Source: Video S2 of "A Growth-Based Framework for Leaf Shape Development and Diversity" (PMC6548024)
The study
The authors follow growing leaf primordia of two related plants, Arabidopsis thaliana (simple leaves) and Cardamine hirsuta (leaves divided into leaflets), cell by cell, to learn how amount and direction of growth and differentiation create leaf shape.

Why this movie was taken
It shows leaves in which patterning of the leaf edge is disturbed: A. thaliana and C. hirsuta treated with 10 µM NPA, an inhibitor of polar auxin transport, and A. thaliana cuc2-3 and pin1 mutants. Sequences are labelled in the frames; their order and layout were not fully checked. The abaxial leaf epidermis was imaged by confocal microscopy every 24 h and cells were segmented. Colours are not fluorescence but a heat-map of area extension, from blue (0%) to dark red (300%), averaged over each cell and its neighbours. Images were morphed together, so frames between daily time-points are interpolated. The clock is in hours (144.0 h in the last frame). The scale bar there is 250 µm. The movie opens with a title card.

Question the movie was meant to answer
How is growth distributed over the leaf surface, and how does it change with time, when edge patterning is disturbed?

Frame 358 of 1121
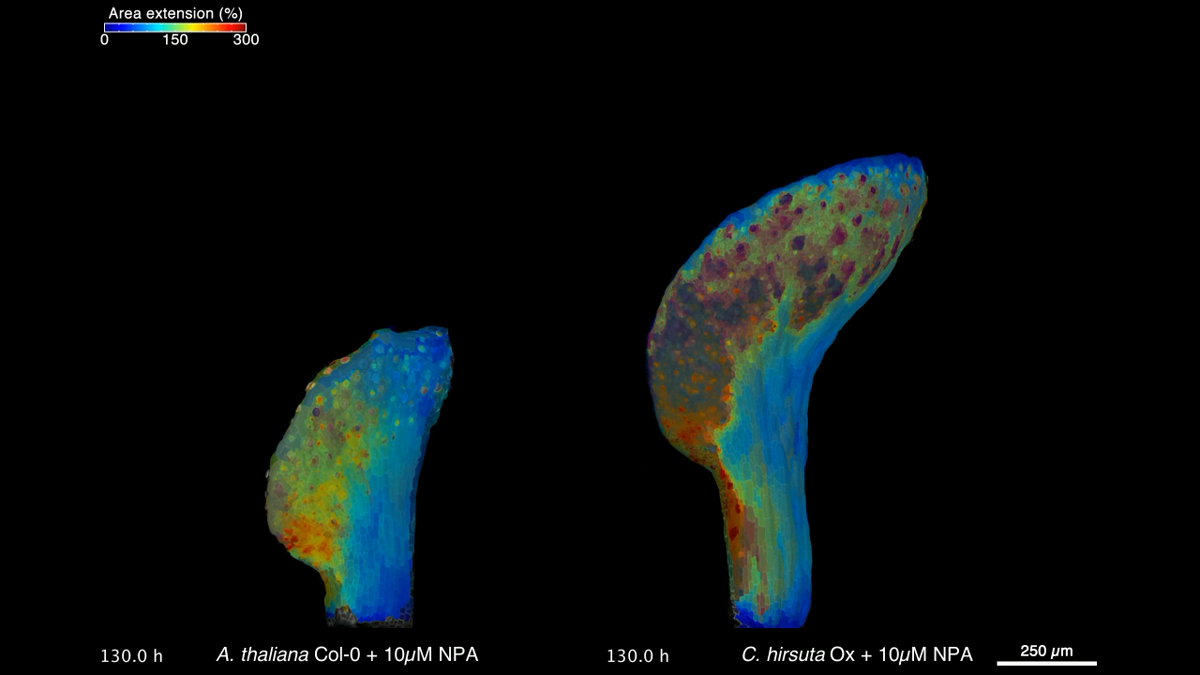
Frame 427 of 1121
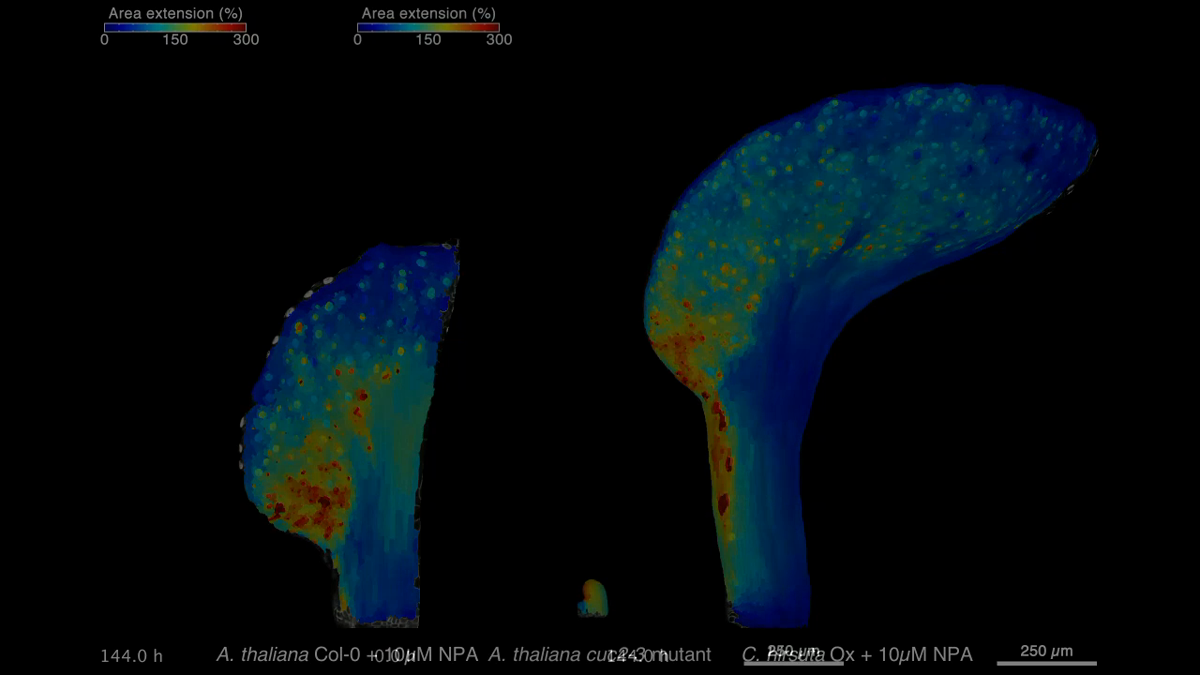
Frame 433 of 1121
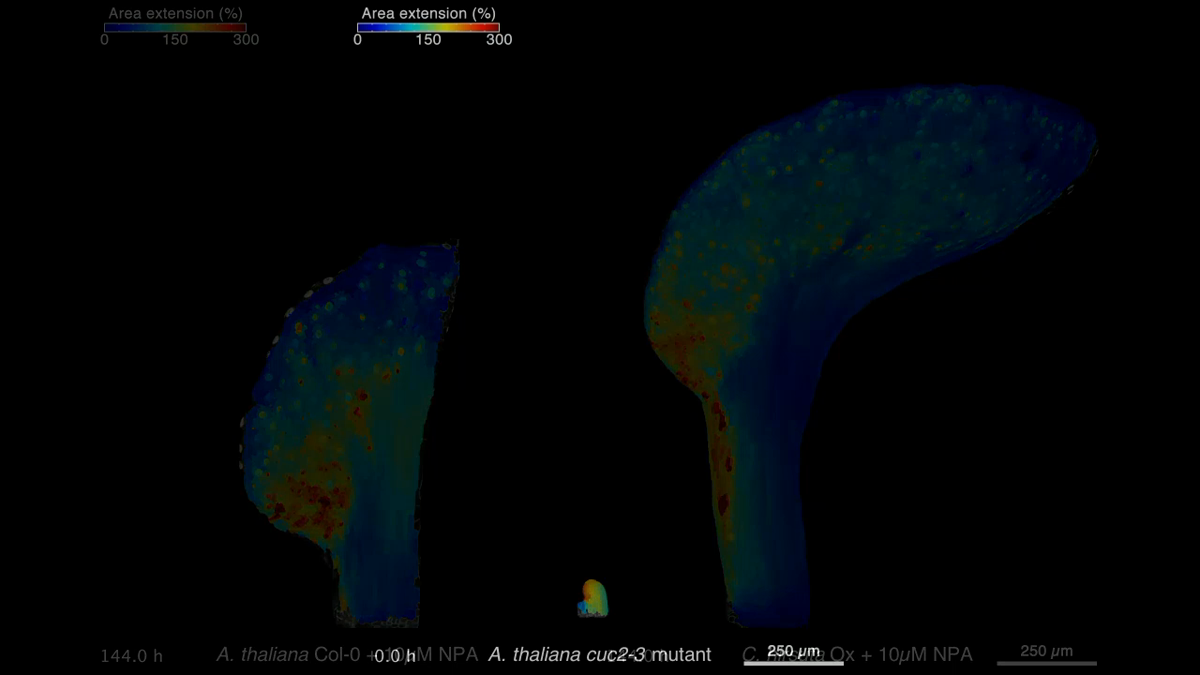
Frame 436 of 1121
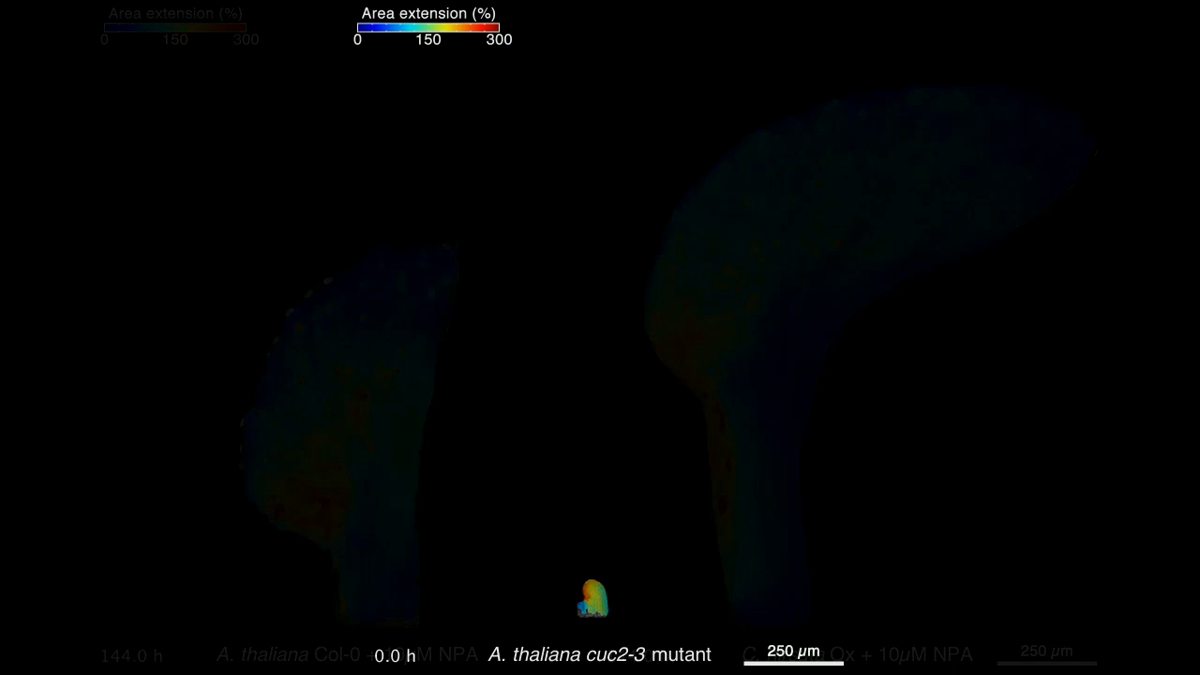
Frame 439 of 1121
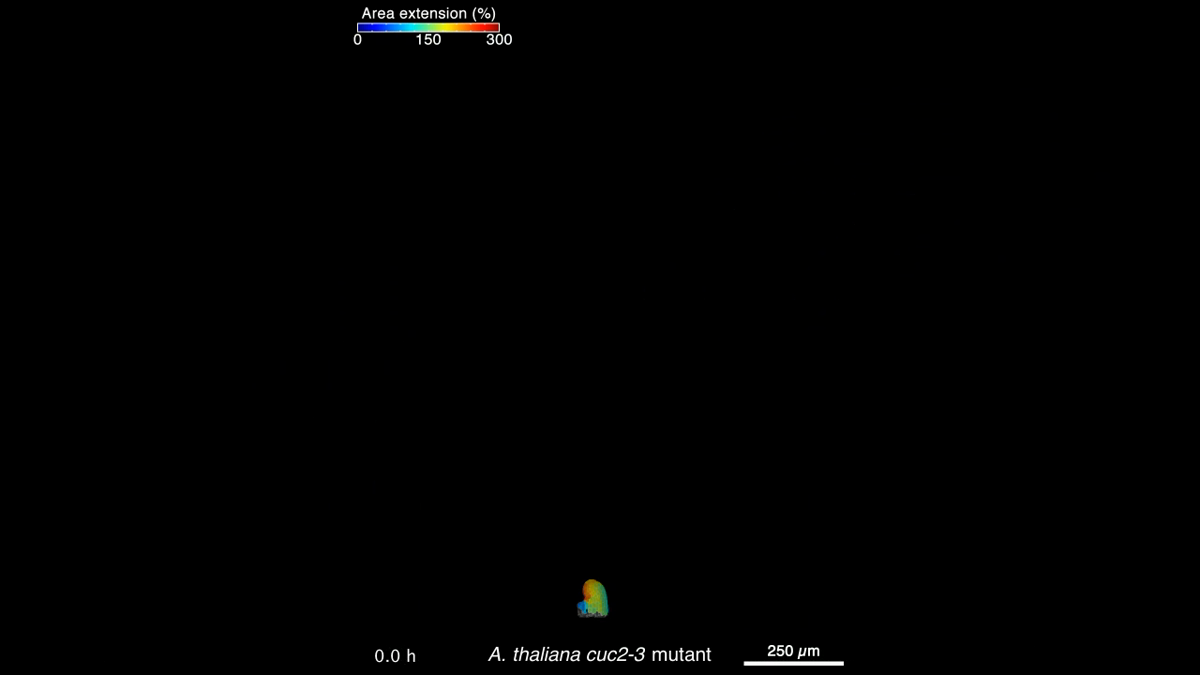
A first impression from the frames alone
The fast petiole strip breaks into separate, spaced peaks. The notes describe a continuous fast strip. At 141-144 h it contains several elongated patches at the top of the scale, separated by slower cells and spaced very roughly 100 µm apart along the edge where untreated Cardamine would carry leaflets. They could be residual, flattened marginal foci that never protrude. They could also be single fast cells or stomatal-lineage groups broadened by neighbour averaging. If they are residual foci, 10 µM NPA has not erased marginal periodicity in this region.

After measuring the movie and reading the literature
Petiole growth spots are probably single fast cells
In one drug-treated Cardamine leaf, all five fast-growing spots along the stalk line up with single fast cells or a short stack of them in the paper's unaveraged map, so they give no support for hidden leaflet sites, although no auxin marker was imaged.

Three things are missing first. No auxin, PIN1 or CUC2 reporter was imaged under the drug, no cell-type marker exists for this stalk, and only one treated Cardamine leaf is shown. Cause is therefore untested.

With auxin transport blocked, Cardamine makes a simple leaf on a stalk. Fast growth follows the blade-side flank of the stalk, and on the last day this strip is dotted. The question was whether the dots are leaflet sites that survived the drug.

The dots are real in the final map: five in the strip and one at the blade corner. Even spacing is not: the five intervals run from 30 to 102 µm, no more regular than chance, although six spots give little power. All six centres lie 25-48 µm inside the visible outline, though the margin may curve out of view. The 'breaking up' is a dissolve between two daily maps, and the cells between are still fast.

The decisive check is the paper's own unaveraged map, Figure S3B. The movie averages each cell with its neighbours; the figure does not appear to. All five strip spots have a dark-red cell or short stack within 5-15 µm. After one common shift the mean mismatch is 2.6 µm; none of 1500 random sets did as well, and without the shift P is 0.04. I read the cells by eye, knowing the spots, and several listed fast cells have no matching patch. Similar cell-sized dots cover the blade, and one sits in an untreated stalk away from any leaflet, the only one among five other leaves checked.

Some measurements went against my reading or did not help. Size does not separate the ideas: 11 of 14 fast objects in untreated leaves are as small as these patches. The division map shows no clear match, and only two of five spots were matched to small cells in the size map. Stomatal-lineage identity is thus an inference, about 60%. In favour of single cells, growth in this stalk runs straight along its length, whereas true protrusions turn growth outward.

I conclude that in this leaf the spots are single fast cells or short stacks, made patch-like by averaging and colour clipping (about 85%). Tracking errors could contribute. A surviving leaflet prepattern stays possible at 3-5%. The source paper already plots these cells (S3B) without discussing them in the passages read; S1, S2, S4 and Figure 2 add no support for foci.

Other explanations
1. Residual flattened leaflet foci, about 5%. For: correct flank; three intervals of 82-102 µm; sizes overlap, since only 3 of 14 objects in untreated leaves (275% cut-off, frames 300 and 380) are 98 µm or longer and the others are 11-73 µm, so size does NOT separate the two ideas. Against: irregular spacing; centres inside the edge; each spot maps to single cells; growth in the petiole stays lengthwise in S3D while true protrusions turn growth outward in S2E. S3D covers 5-7 DAI and is low resolution.
2. Lineage or segmentation error in one or two cells, spread by averaging, about 7% as main cause. For: hand-assigned parent relations; uniformly clipped 53x25 µm patch. Against: 13 such cells were listed in the strip. Not testable without meshes.
3. Late-dividing cell clusters of non-stomatal type, about 3%. For: scattered divisions in the strip in S3F. Against: no clear match.
4. Compression or dissolve alone, under 1%: the spots persist through frames 379-411 and appear in S3B.

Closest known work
PMC6548024 (source, opened): nearest. Same: the fast petiole cells are drawn in S3B. Left over: only the remark that averaging turns them into patches that look like foci. 
PMC3457992 (opened, passages): stomatal-lineage cells among elongating cells in Arabidopsis pedicels; no growth map, no NPA. 
PMC11214078 (opened, passages): ChCUC1 raises the number of DR5 foci in A. thaliana leaves; no hit for NPA. 
PMC4691893 and PMC8324025 (opened, passages): nothing bearing on this found. 
Six searches found no report of leaflet spacing surviving NPA in Cardamine.

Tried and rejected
Regular spacing: not more regular than random, low power. Gradual breakup: a dissolve. Patch size as proof against leaflet foci: dropped, sizes overlap. Match to divisions in S3F: no clear match. Match to small cells in S3H: only 2 of 5, so 'small' is no longer part of the main claim. Present in every petiole: no, 1 of 5 other leaves checked. Lengths printed in a check used a wrong bar only in its fallback; the bar read 100 px.

